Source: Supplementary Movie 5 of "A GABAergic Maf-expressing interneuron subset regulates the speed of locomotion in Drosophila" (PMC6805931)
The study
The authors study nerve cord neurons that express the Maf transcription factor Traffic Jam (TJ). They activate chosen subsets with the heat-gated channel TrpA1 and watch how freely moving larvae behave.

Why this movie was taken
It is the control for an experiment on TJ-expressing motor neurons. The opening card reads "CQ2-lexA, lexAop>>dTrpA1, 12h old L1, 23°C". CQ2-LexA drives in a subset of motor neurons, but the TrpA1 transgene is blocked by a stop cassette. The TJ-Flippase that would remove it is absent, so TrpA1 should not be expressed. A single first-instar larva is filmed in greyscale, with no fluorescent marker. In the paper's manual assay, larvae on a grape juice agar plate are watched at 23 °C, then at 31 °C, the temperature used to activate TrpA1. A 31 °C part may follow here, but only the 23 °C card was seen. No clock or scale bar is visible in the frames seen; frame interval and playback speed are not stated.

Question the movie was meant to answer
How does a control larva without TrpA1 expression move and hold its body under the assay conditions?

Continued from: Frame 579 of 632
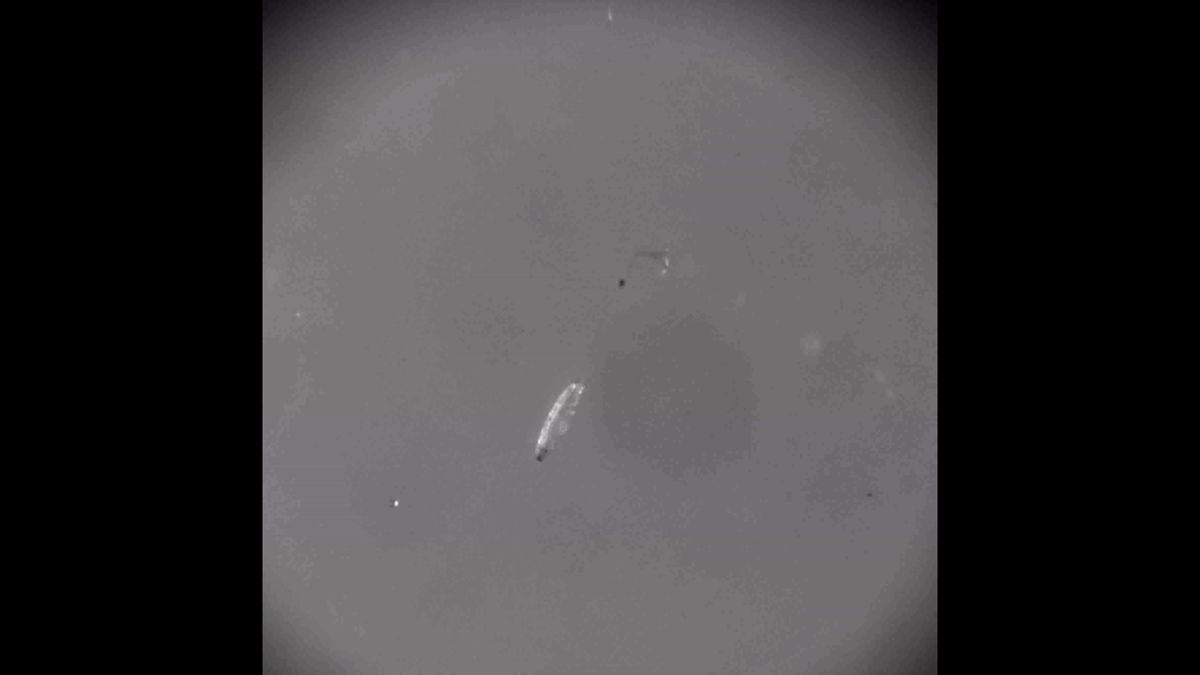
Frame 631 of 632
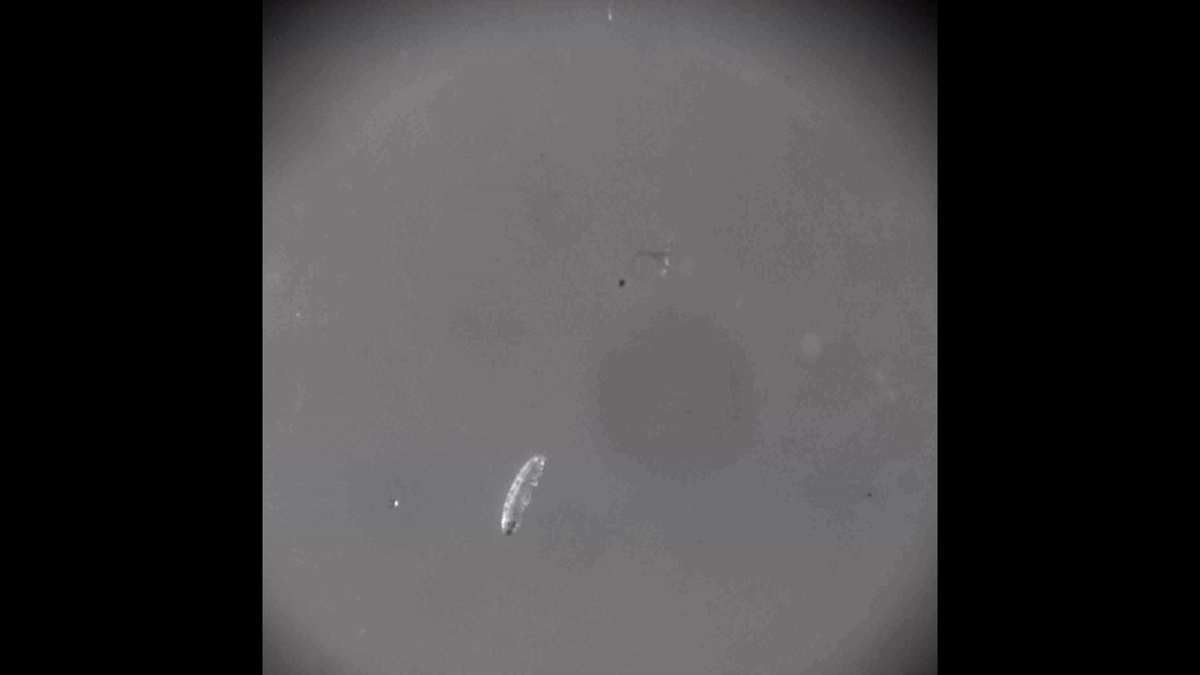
The larva is still crawling forward at 31 °C, covering just under one more body length, but it slows gently because its strides shorten. The head keeps leaping forward every 10 to 12 frames, as before, while the gain per stride falls from about 0.22 to about 0.15 of a body length. Its circuits are therefore still launching waves at the warm rate, and each wave now produces less forward travel. The speed remains higher per frame than at 23 °C if both parts play at the same rate.

The strides are shortest when the front segments curve mildly to the larva's left, probably through slightly stronger longitudinal contraction on that side. A bent front may turn part of each wave into a change of heading rather than progress, but with a single bend this is only a guess.

Body length stays nearly constant and neither end is visibly drawn up. In this animal, heat and the unrecombined transgenes therefore do not prevent crawling or impose a dorsal contraction posture. The study's companion larva with TJ-Flippase added also crawls extended at 31 °C, with a similar stride rhythm. Normal crawling alone therefore cannot show whether TrpA1 is absent, and weak leak remains untested.

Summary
A *Drosophila* larva crawls when ventral nerve cord circuits time motor neuron firing so that body-wall muscles shorten segment after segment, while left-right differences steer. At 23 °C (frames 75-335) the larva crawled forward with its trunk extended, its head leaping ahead about every 20 frames and gaining about a fifth of a body length per stride. Between frames 279 and 287 it swept its head to one side, delayed its next stride, and turned by just over 20 degrees. The 31 °C card came at frame 341. The larva shown from frame 415 stepped forward to a mark on the plate, recoiled by about a tenth of its length by frame 423, bent its head aside, and then strode steadily about every 11-12 frames with strides of about the same size. It covered about 1.6 body lengths between frames 495 and 579. Its strides shortened toward frame 631 while their rate held. Neither end was visibly drawn up at either temperature. Real time is unknown.

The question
The control larva crawls forward, steers and keeps an extended body at 23 °C (frames 163, 249, 335) and still does so at 31 °C (frames 495, 579, 631), where its stride rate is about 1.7 times higher. It shows no sustained shortening or raised ends, so neither heat nor the unrecombined transgenes impose strong dorsal contraction. The movie answers clearly for gross crawling, stride rhythm and posture. It answers only partly overall: it shows one larva per condition, perhaps not the same one, from above, without a check of TrpA1 expression. In the companion movie with TJ-Flippase (Supplementary Movie 6) the larva also crawls extended, with strides about 20 frames apart at 23 °C and 11 at 31 °C. Normal crawling is therefore not evidence that the channel is absent. In Supplementary Movie 3, where all TJ neurons carry TrpA1, the larva at 31 °C is short, broad and still, so a strong effect of activation is visible in this assay.

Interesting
First, the gain in speed at 31 °C came from stride rate, with stride length almost unchanged. Confidence is high if playback rates match. The cause could be warming of central circuits and muscle, or thermosensory arousal. Filming the same larva through a temperature ramp, with thermosensory mutants alongside, would separate these.

Second, the tail held its place while the front segments bent sharply, at both temperatures, and at 23 °C the next stride came about half a cycle late. Steering circuits may briefly suppress the start of a posterior wave. Confidence is moderate, from two turns. Calcium imaging of segmental muscles or motor neurons during turns would test this.

Third, at 31 °C the larva backed up just after its head reached a surface mark (frames 421-423), then bent away from its earlier course. This could be a touch response, a heat-evoked backward step or chance; confidence in the movement is high but in its cause low. Presenting similar marks at both temperatures would decide.

